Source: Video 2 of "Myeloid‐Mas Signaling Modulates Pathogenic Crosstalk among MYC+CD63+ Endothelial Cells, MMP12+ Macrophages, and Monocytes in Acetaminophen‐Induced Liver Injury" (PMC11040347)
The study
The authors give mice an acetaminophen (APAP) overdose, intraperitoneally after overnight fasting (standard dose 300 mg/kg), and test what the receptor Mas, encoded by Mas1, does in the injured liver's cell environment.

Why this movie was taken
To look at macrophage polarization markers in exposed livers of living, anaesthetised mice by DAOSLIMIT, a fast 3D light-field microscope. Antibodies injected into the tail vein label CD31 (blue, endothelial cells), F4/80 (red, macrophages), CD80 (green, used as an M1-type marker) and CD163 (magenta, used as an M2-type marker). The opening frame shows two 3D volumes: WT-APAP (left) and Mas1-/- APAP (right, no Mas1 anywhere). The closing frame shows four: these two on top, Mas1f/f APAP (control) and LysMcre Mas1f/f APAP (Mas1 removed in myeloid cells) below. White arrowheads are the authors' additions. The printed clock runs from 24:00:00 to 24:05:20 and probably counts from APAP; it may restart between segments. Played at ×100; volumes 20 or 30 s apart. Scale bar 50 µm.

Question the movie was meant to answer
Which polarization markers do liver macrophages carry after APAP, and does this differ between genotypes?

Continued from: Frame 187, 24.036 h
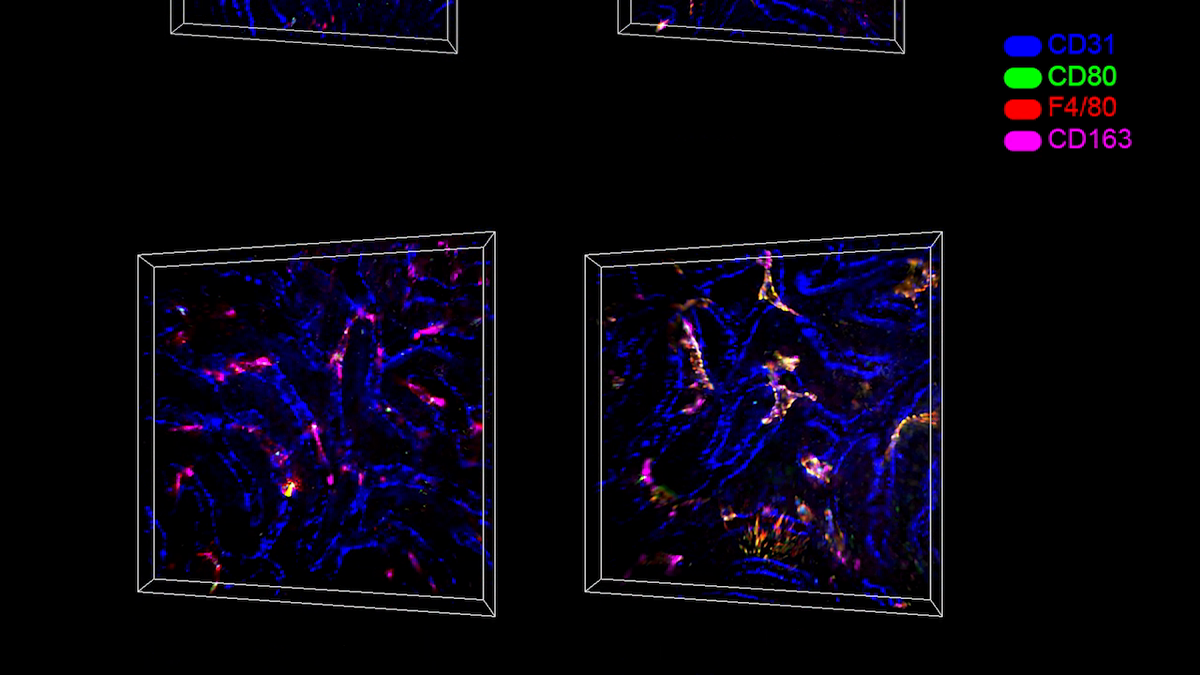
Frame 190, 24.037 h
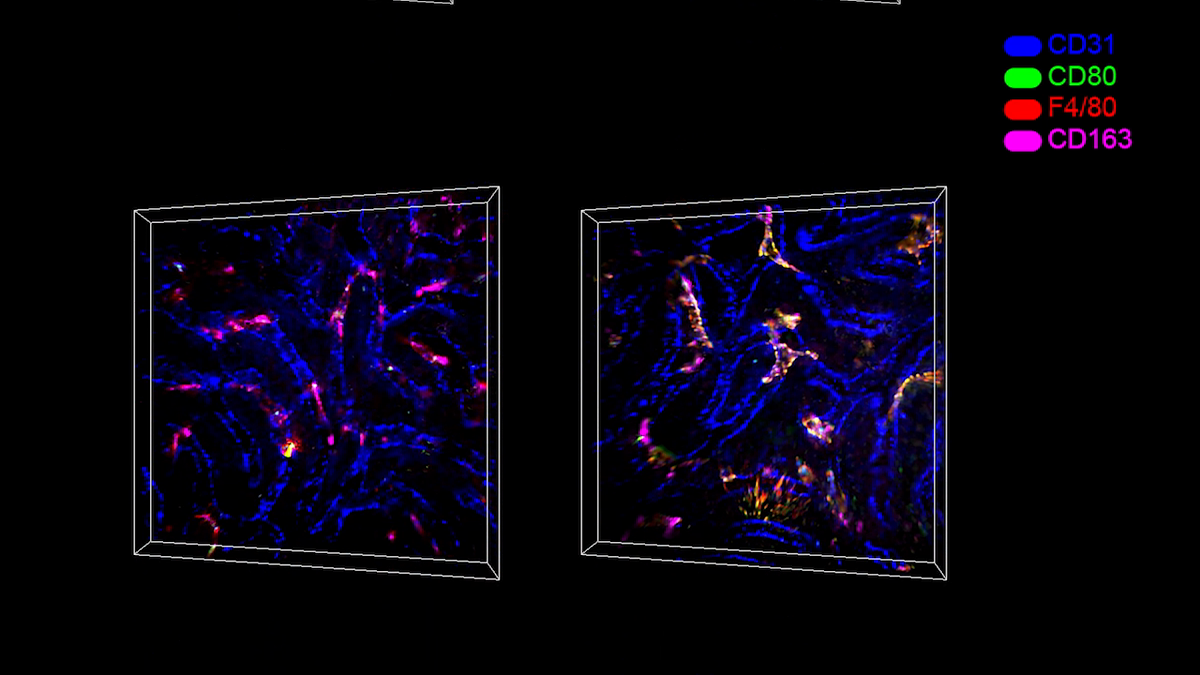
The macrophages in the control and myeloid-knockout livers show no biological change: every cell keeps its place against the CD31-lined sinusoids and its marker pattern, while the display only slides and tilts slightly. This tells us nothing about how stable the cells are over time, because it appears to be the same stored moment.

The knockout field does show that the mixed state is not uniform. The branched macrophages near its centre blend CD80, F4/80 and CD163 along their arms, but the CD163-rich cell lower down has only a small, separate CD80 spot at its edge, next to the dim CD80-bearing patch. Those markers probably sit on neighbouring cells or fragments there, so this site should not be counted as a triple-positive macrophage. The fan of streaks keeps its shape, but so small a tilt cannot tell real tissue from an artefact.

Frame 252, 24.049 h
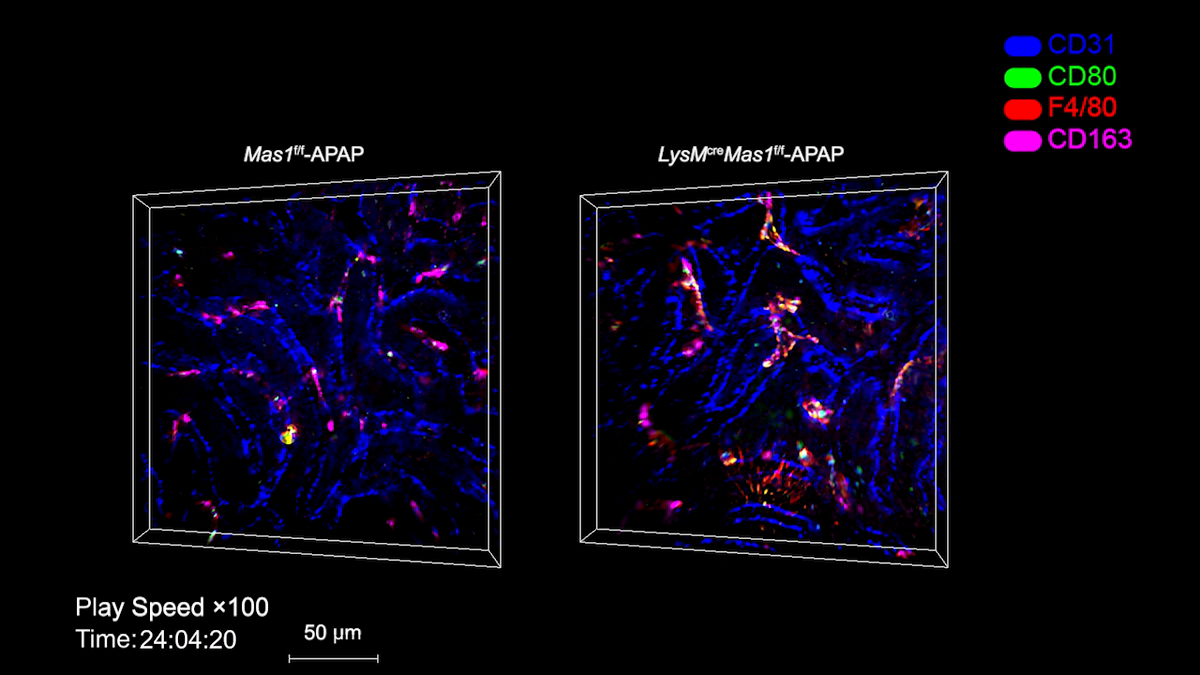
Both lower livers are now followed through real time, as the restarted clock runs from 24:00:00 to 24:04:20, and their macrophages stay anchored. The Y-shaped, elongated and branched knockout cells keep their places along the sinusoids, and most control cells keep F4/80 with CD163. As in the first pair, this marker state looks established rather than being acquired during imaging. The control's CD80-bright exception also persists, so it is not a momentary flash.

The fan of streaks fades, returns, fades again and reappears with less CD80. That is unlike the steady macrophages and favours a reconstruction or motion artefact, so its earlier constancy only reflected a frozen volume.

In the knockout, CD80 dims on all the main macrophages over about three minutes, by roughly a quarter on the Y-shaped cell and 40-50% on the elongated and branched cells, corner cluster and curved band. F4/80 falls much less on most of them, but by about a third on the corner cluster. CD31 and F4/80 meanwhile shift together by about 1 µm in the upper half of this field, so tissue movement or bleaching is likelier than many cells shedding CD80 at once. Tiny CD80-channel specks, some overlapping CD31, become more evident, perhaps platelets, fragments or antibody aggregates.

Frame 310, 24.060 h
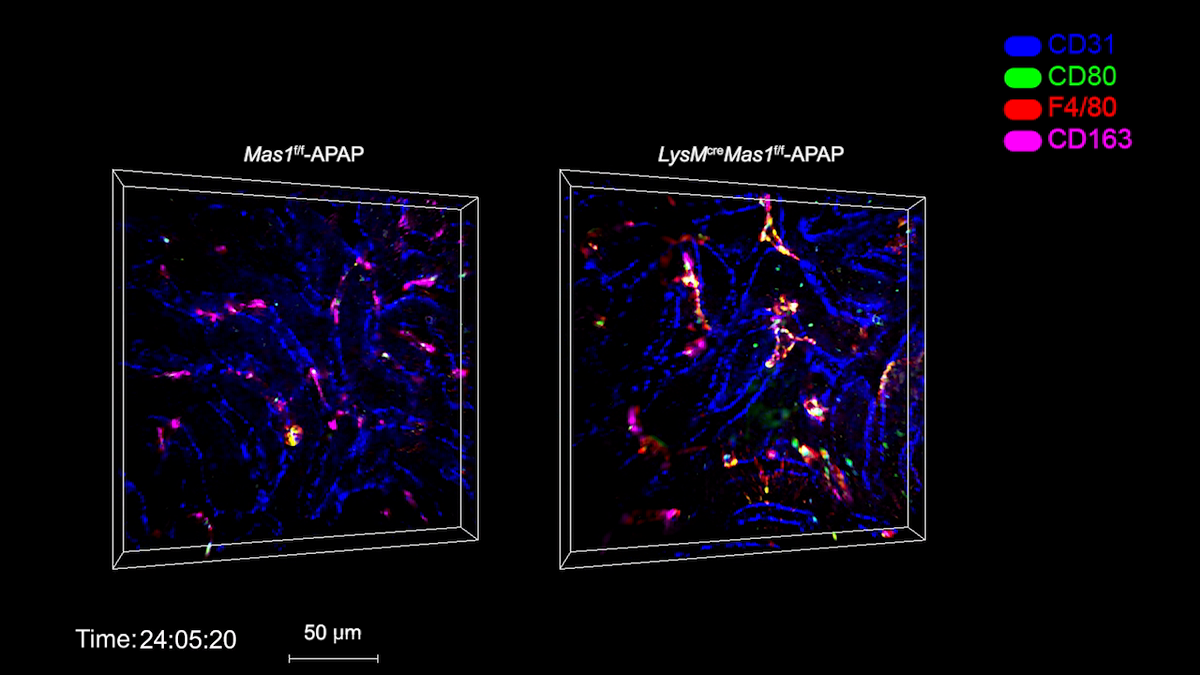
The macrophages remain anchored in real time until the clock stops at 24:05:20. After that only the view turns, so the later shape changes are not movement. In the myeloid knockout, the Y-shaped, elongated and branched cells keep CD80 with F4/80 and CD163 from both sides, supporting a mixed state. Control macrophages still mostly pair F4/80 with CD163, and the CD80-bright exception remains.

CD80 recovers on the Y-shaped, elongated and branched cells and the curved band over the last live minute, so bleaching cannot be the main cause of their earlier dimming; a small tissue shift or varying reconstruction fits better. The corner cluster hardly recovers, and the fan fades as the others brighten. Beside the fan, several compact CD80-rich spots separate from the F4/80 bodies as the view turns, so they may be neighbouring leukocytes or fragments. Knockout specks roughly double, and most hold their places between volumes, so they are not simply flowing past. A diffuse CD80-channel haze without cell outlines brightens about threefold, too fast for steady autofluorescence; antibody collecting in injured tissue or a shifted depth is possible.

A small speckled ring lies at matching positions in both fields, and the WT ring lay there too. That strongly favours a fixed optical artefact over a cell.

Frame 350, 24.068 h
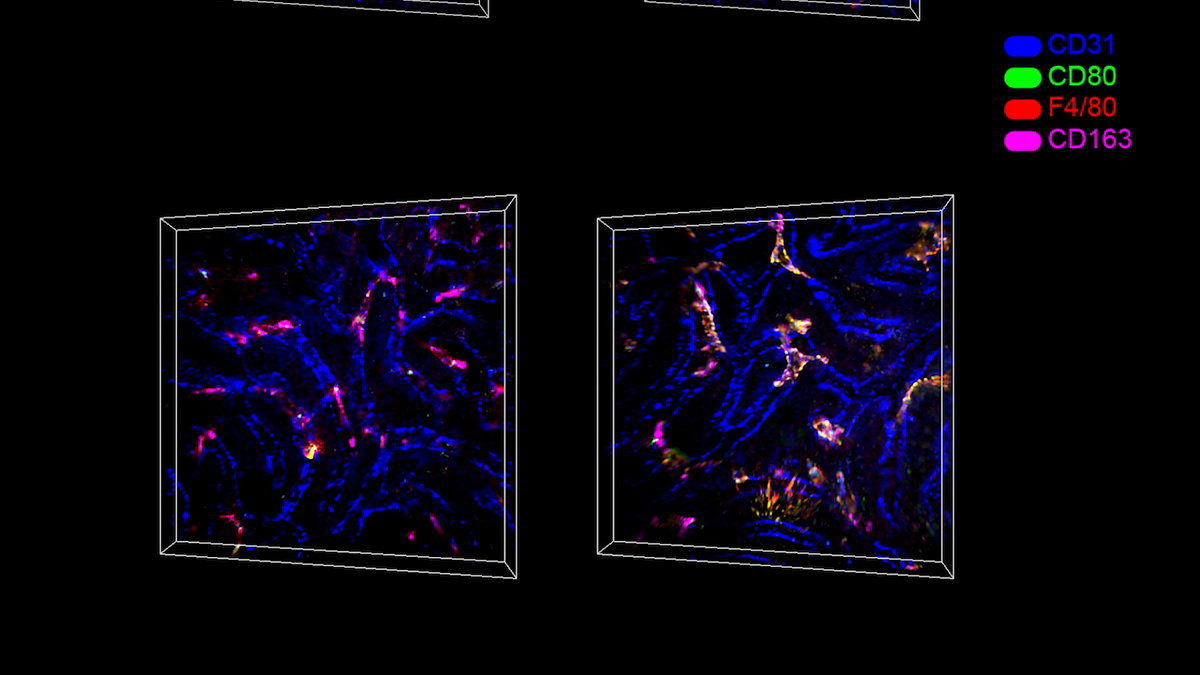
The macrophages do nothing new here. While the clock stays at 24:05:20 only the view turns, and the Y-shaped, elongated and branched knockout cells keep CD80, F4/80 and CD163 together through the opposite tilt. Most control cells remain F4/80 with CD163.

The abrupt change at the end is not a cellular response. The clock disappears, the fan and corner cluster return at once, and the field closely matches the earlier frozen volume, so the display has probably switched back to it.

That switch makes a useful comparison. The main knockout macrophages and the control's CD80-bright exception occupy the same sites with similar markers in both volumes, as expected of adherent cells in an established state. The compact CD80-rich spots and many specks are missing or much weaker in the earlier volume, so they built up during the recording and are poor evidence of macrophage polarization. They held their places once present, which fits arrested leukocytes or platelets, fragments, slowly binding antibody or a tissue shift better than flowing cells. The speckled rings are also fainter in the earlier volume, as expected if they follow the channel's brightness rather than a cell.

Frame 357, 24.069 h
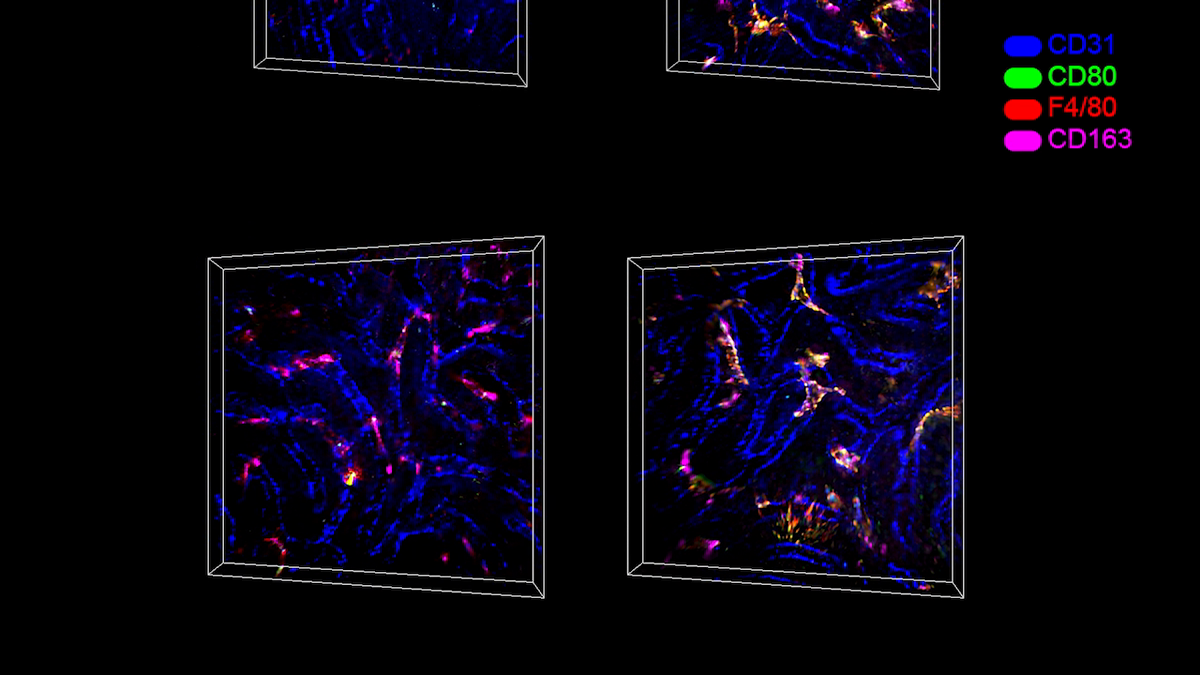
The macrophages do nothing new here: with the volumes frozen, the lower livers only slide and shrink, and every cell keeps its site and markers, including the control's CD80-bright exception.

The returning lower strips of the first pair now put WT and Mas1-/- tissue in the same view as the conditional pair. The Mas1-/- strip holds several branched macrophages blending CD80 with F4/80 and CD163, much like the branched cells of the myeloid knockout. The shared pattern fits Mas acting through myeloid cells, although these are the same fields seen before and not new replicates.

The WT strip is almost bare of macrophages, with only a few faint F4/80-bearing spots, whereas the Mas1f/f control carries many F4/80- and CD163-bearing cells. Both controls should have working Mas, so macrophage number probably varies with the field or animal. That weakens abundance as a Mas effect, while CD80 remains the more consistent difference.

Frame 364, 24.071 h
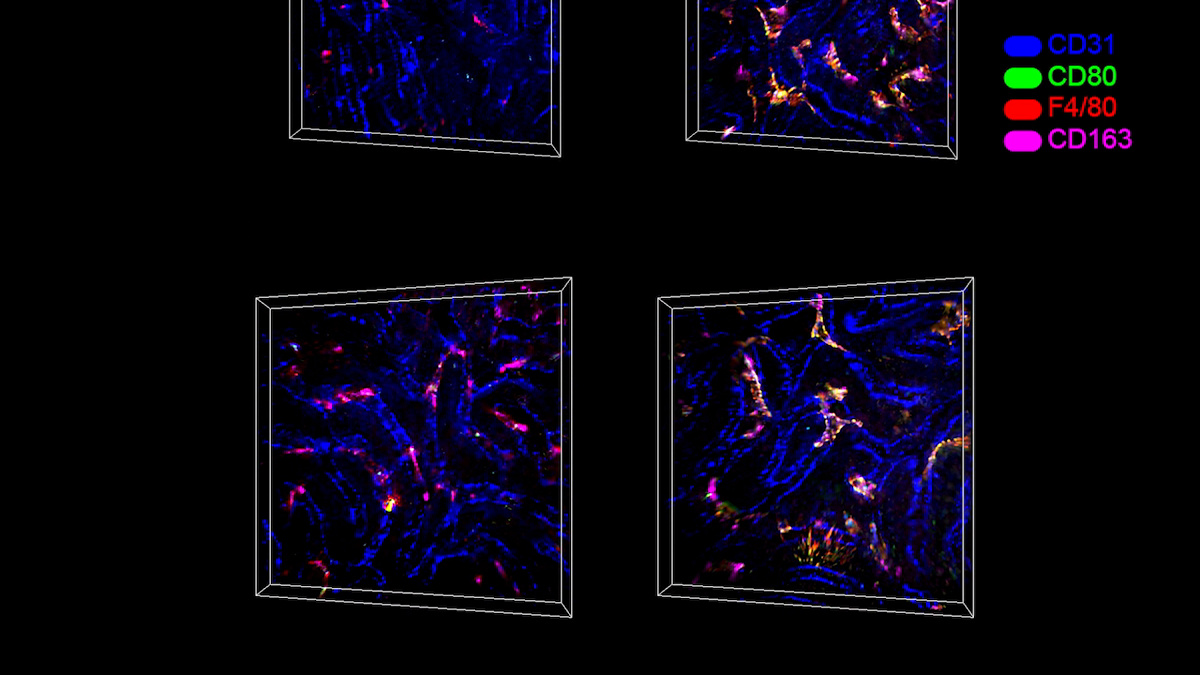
The macrophages again do nothing new, since only the display slides and shrinks, but more of the first pair's tissue is uncovered. In WT, a few small macrophages now appear along the sinusoids, carrying F4/80 with CD163 and no obvious CD80, so my "almost bare" description applied only to the edge strip. They still look sparser than the Mas1f/f control macrophages, but share their marker pattern.

The Mas1-/- strip is filling with branched and compact macrophages that blend CD80 with F4/80 and CD163, more closely packed than in the myeloid knockout. Myeloid Mas loss therefore seems to reproduce the marker state but not the crowding, which could reflect other cells lacking Mas, heavier local injury or simply the field chosen.

The control's CD80-bright exception is a compact spot at the edge of an F4/80 halo with little CD163. It differs from the mixed knockout cells, and might be an M1-like macrophage or trapped antibody.

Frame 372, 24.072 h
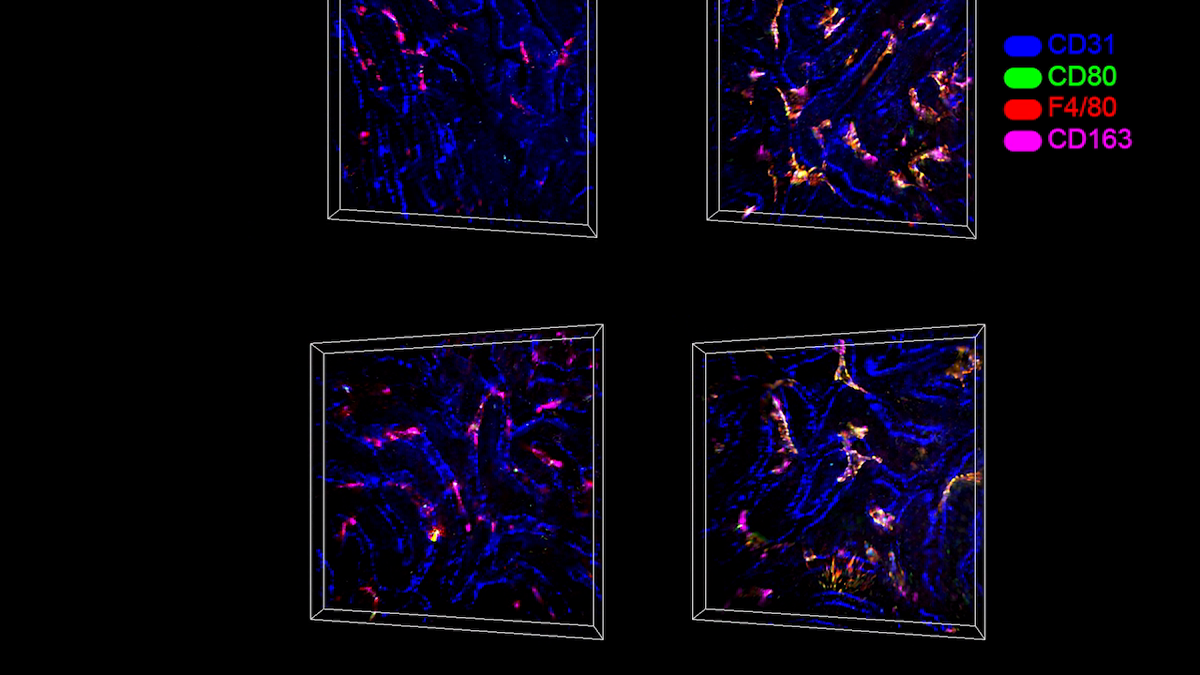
The macrophages stay in the same stored moment while the display slides and shrinks, but the newly uncovered tissue narrows one difference between the two controls. WT macrophages prove to be patchy: several slender ones line up along the parallel sinusoids on one side, with a few more near the opposite edge and few in between. They carry F4/80 with CD163 and no obvious CD80, like most Mas1f/f macrophages. My impression of sparse WT macrophages therefore came partly from seeing the emptier end first.

The Mas1-/- macrophages remain bulkier, more branched and more crowded, and most new ones again blend CD80 with F4/80 and CD163. One long, straight body running alongside a CD31-lined channel blends F4/80 and CD80 with little CD163, so the balance varies here too. A faint CD80 patch lacks F4/80 and may be another leukocyte or background, so it should not count as an M1-like macrophage.

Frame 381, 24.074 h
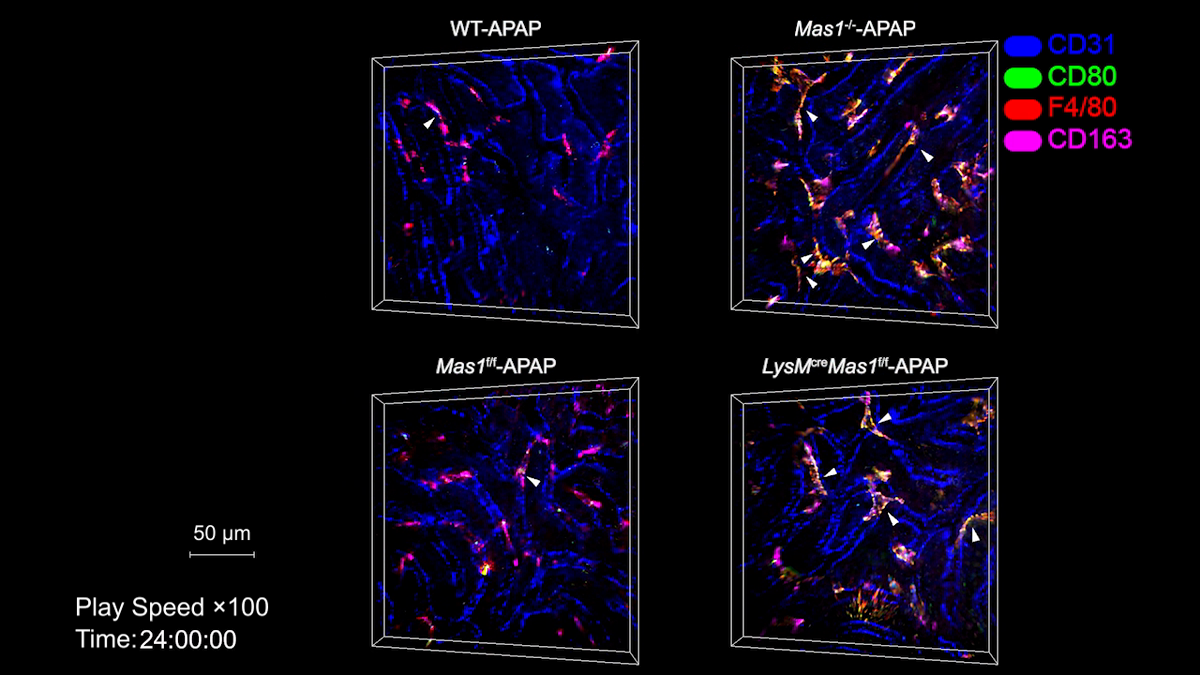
The macrophages do not act in this interval, but all four livers are now fully visible and labelled, confirming the inferred genotypes. Macrophages in WT and Mas1f/f liver mostly pair F4/80 with CD163, while many in both knockouts add CD80. A large branched Mas1-/- macrophage uncovered at the field's edge fits: CD80 and F4/80 fill its upper arms, and CD163 joins lower down. The long straight body I called CD163-poor has CD163 mixed in at its upper end.

The authors mark one macrophage in each control, five in Mas1-/- and four in the myeloid knockout. The marked control cells carry small pale spots, so the arrowheads may pick out CD80 overlapping CD163. If so, myeloid Mas normally makes this mixed state rarer rather than blocking it. The fan, corner cluster and CD80-bright control exception are unmarked.

The clock now reads 24:00:00, so the frozen volumes are probably the starting state. The phenotype was therefore already present, but its onset and its effect on repair remain untested here.

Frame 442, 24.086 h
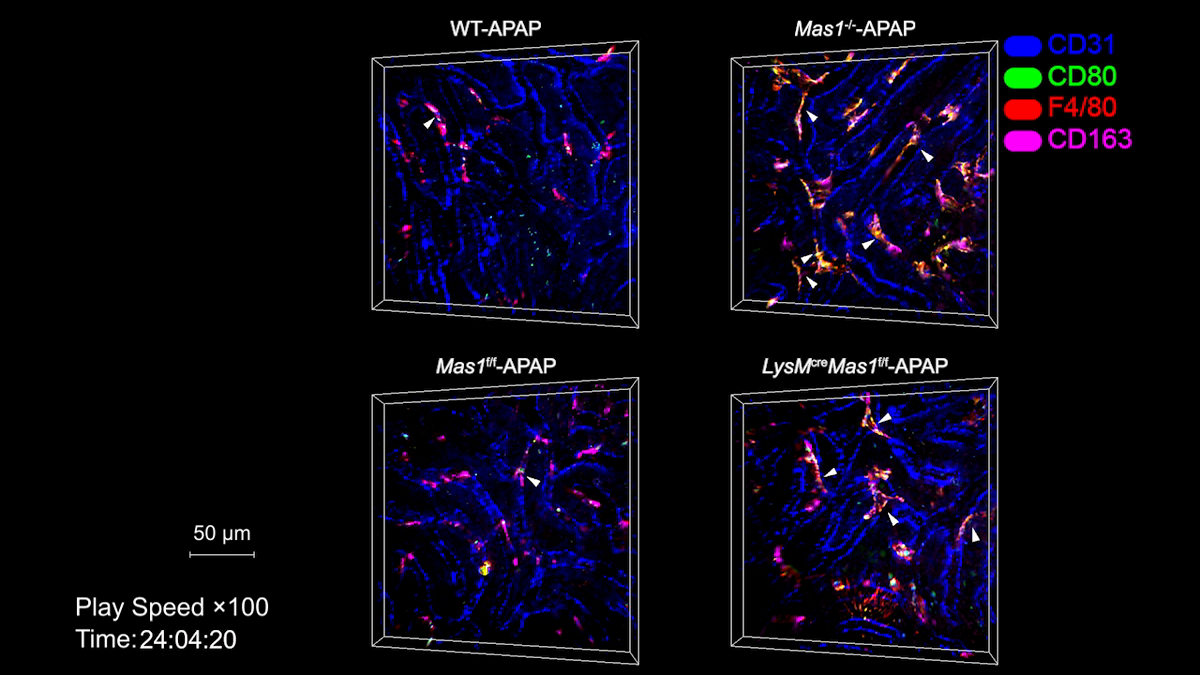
The macrophages in all four livers stay lodged along their sinusoids for more than four minutes, now on one clock, and none visibly crawls, divides or changes identity. This is probably the same recording as before, shown together, so it confirms the genotype contrast without adding replicates. Marked Mas1-/- macrophages keep CD80 with F4/80 and CD163, while most WT and Mas1f/f cells remain F4/80- and CD163-bearing.

In the myeloid knockout, CD80 weakens across all the main macrophages, not only the corner cluster and curved band, falling most in the first minute and nearly halving overall within about three. F4/80 falls less, so the branched cells look richer in F4/80 and CD163. In Mas1-/- cells CD80 falls only about a fifth, in step with F4/80. Tissue or reconstruction changes across the field are likelier than shedding by many cells at once. The CD80 level is therefore less secure than the cells' positions.

CD80-channel specks rise steadily in WT, several-fold overall. Myeloid-knockout specks dip and then rise, Mas1f/f specks rise slightly, and Mas1-/- gains none. The pattern does not follow Mas, so they probably reflect platelets, fragments or antibody aggregates rather than Mas-dependent polarization.

